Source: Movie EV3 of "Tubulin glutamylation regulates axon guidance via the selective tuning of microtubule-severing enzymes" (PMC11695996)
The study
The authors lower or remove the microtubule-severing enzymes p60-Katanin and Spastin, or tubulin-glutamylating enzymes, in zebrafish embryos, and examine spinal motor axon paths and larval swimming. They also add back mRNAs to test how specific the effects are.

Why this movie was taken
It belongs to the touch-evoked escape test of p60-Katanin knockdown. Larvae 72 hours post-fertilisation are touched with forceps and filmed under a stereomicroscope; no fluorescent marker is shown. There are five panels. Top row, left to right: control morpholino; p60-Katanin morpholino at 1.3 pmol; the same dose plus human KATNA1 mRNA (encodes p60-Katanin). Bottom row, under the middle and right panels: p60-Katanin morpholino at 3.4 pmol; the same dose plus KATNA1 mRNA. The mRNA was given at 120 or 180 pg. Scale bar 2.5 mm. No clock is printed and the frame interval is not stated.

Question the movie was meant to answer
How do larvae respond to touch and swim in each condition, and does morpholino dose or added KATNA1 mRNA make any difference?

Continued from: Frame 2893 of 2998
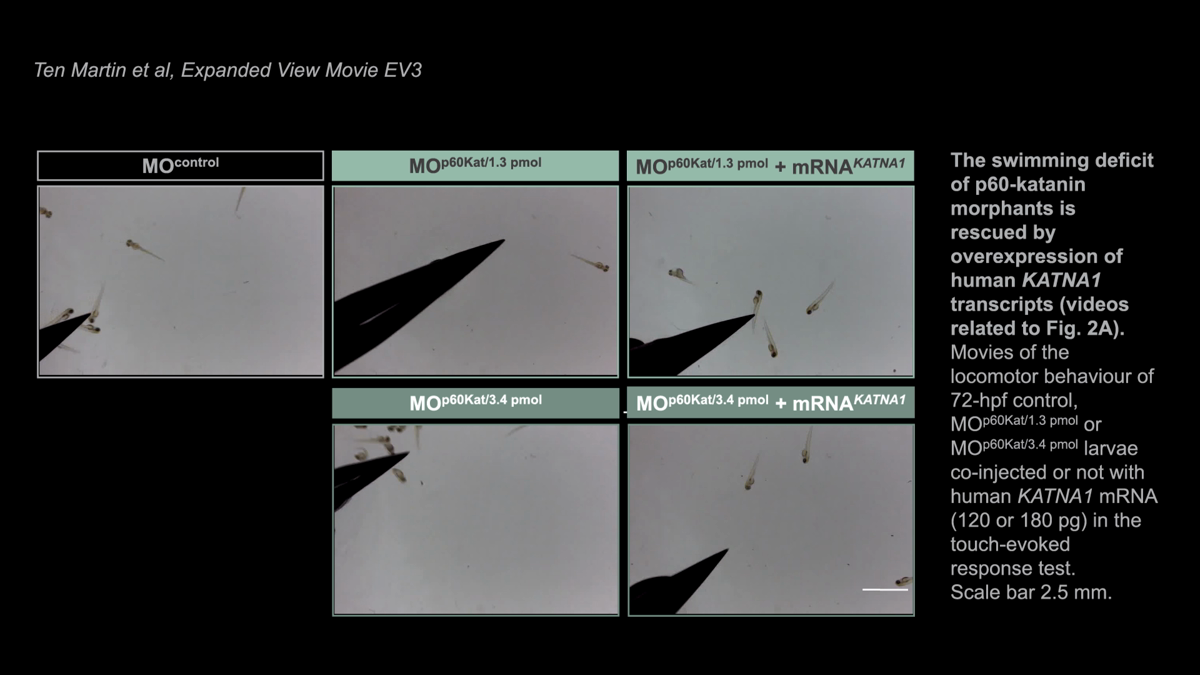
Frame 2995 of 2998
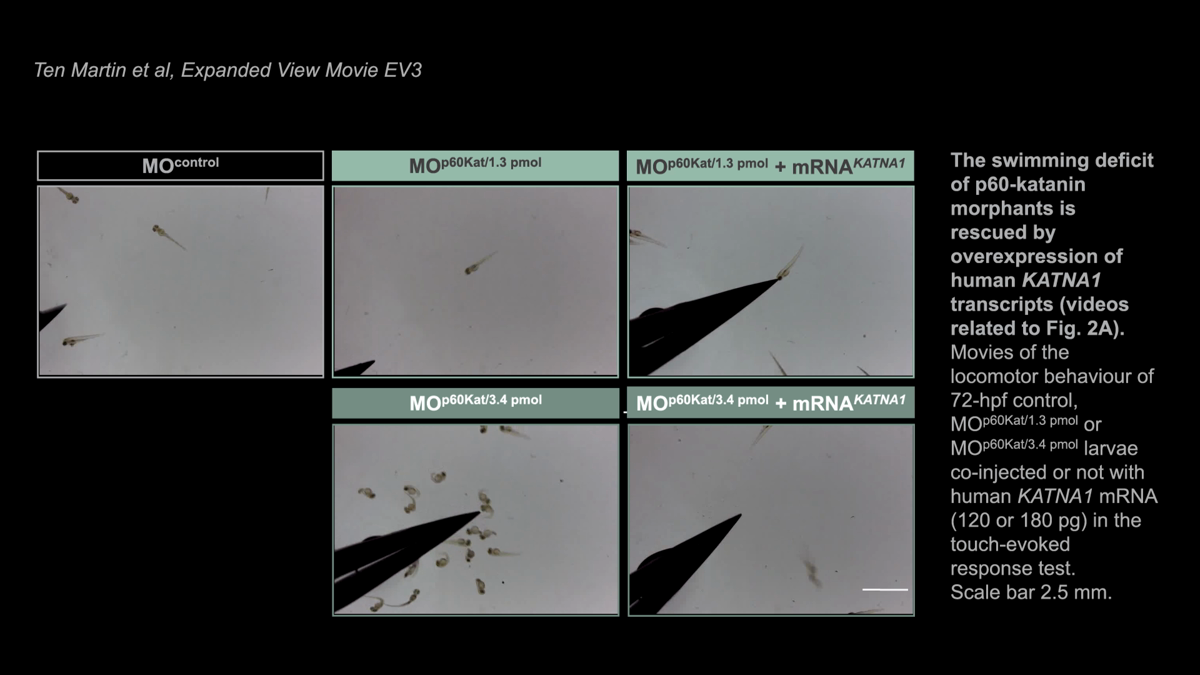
Touch still drives swimming in straighter severe morphants, while curled ones go nowhere. At 3.4 pmol, one fairly straight larva turns at the forceps and stops within about half a body length. A second, held at the tip for some frames, leaves as a bent streak and is gone within ten frames, probably settling just beyond the field. A straight sibling far from the forceps swings round and swims out of view in about ten frames, more than the slight drift can explain, so it can beat fast without being touched. The curled cluster drifts with its arrangement intact.

At 1.3 pmol, the larva held at the tip for about 35 frames leaves as a wavy streak and stops beside the shaft a little over two body lengths away, much as controls do.

KATNA1 larvae leave in turn at both doses. After 3.4 pmol, one departs as its companion stays; that companion is later a wavy blur two body lengths from the tip. After 1.3 pmol, one probably joins a distant sibling, and the next moves off. Controls also clear the forceps.

Across the movie, KATNA1 supports p60-Katanin loss as the cause, but axon wiring and body shape remain inseparable here.

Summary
Touch normally excites sensory neurons, which drive hindbrain and spinal circuits so that motor axons make the trunk bend and beat. p60-Katanin cuts microtubules and probably helps those axons reach their muscles. Frame numbers serve as times because no clock is given.

At frame 1, before responses could be judged, many 3.4 pmol larvae were already curled, while controls and most KATNA1 larvae were straight. Touched controls escaped throughout, usually leaving the forceps or resettling within about ten frames (66–76), sometimes after waiting (1843–1879). At 1.3 pmol, straight larvae mostly swam one to three body lengths or left (301, 1796, 2606–2636, 2971), but a strongly curved one circled in place (436–481, 703). At 3.4 pmol, curled larvae beat for long periods without travelling, about 95 frames in one case (1151–1246) and 50 to 80 in others (1381–1441, 2601–2721), and their cluster persisted to the end. Straighter siblings escaped repeatedly (166, 776, 1606, 1926, 2446, 2831). With KATNA1, touched larvae departed while companions mostly stayed, at both doses (1879, 2041–2151, 2876). Sensing and rhythmic contraction therefore survive in many severe morphants; propulsion is what most often fails, and chiefly in curled bodies.

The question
The movie answers this partly. Dose clearly matters: most 1.3 pmol larvae are straight and many leave when touched, whereas curled 3.4 pmol larvae mostly remain clustered (frames 1, 1093, 2557, 2995). KATNA1 larvae at 3.4 pmol are mostly straight and escape readily (161, 591, 1806, 2876), which supports p60-Katanin loss as the cause. Its benefit at 1.3 pmol is less certain, because many larvae without mRNA also escape over similar distances, and a short, bent larva remains among the rescued ones (516, 2846). Dish movement, uncalibrated touch, uncertain identities and the missing frame interval prevent measurement of speed or response rate. Nor can the movie separate faulty motor wiring from altered body shape. Companion movies of this study (EV1, EV2) report split or misrouted motor nerves already at 1.3 pmol, so a wiring fault is real, but its share of the swimming defect is not shown here.

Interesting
1. Body curvature accompanies poor escape, and KATNA1 larvae are mostly straight. Katanin loss might also disturb cilia or axial development: in other zebrafish work, impaired cilia motility curves the embryonic body (PMC7240301), and the p80 partner of katanin is needed for motile cilia, though its zygotic mutants curve only weeks later (PMC9464966). The association is clear; the mechanism is a guess. Imaging cilia and the Reissner fibre, and recording motor nerves in paralysed larvae, would separate shape from circuit output. Motor-neuron-specific KATNA1 would test which tissue matters.

2. Severe morphants often beat far longer than controls take to leave and settle: curled ones for 50 to 95 frames, and probably one straight one for about 100 (1616–1736). This argues against simply weak or brief motor drive. Poor stopping of the swim rhythm, absent feedback from forward motion, or continued irritation could explain it. I am confident of the long bouts, not of the cause. High-speed video and recordings of fictive swimming, which remove body mechanics, would test it.

3. Siblings given 3.4 pmol differ greatly: straighter ones escape, although even they look about a sixth shorter than controls. Residual p60-Katanin, innervation or better thrust could explain this. Tracking individuals, then imaging their motor axons and measuring p60-Katanin, would test it. Larvae in all groups also wait at the forceps before leaving, so calibrated touches are needed before delay is read as a deficit.

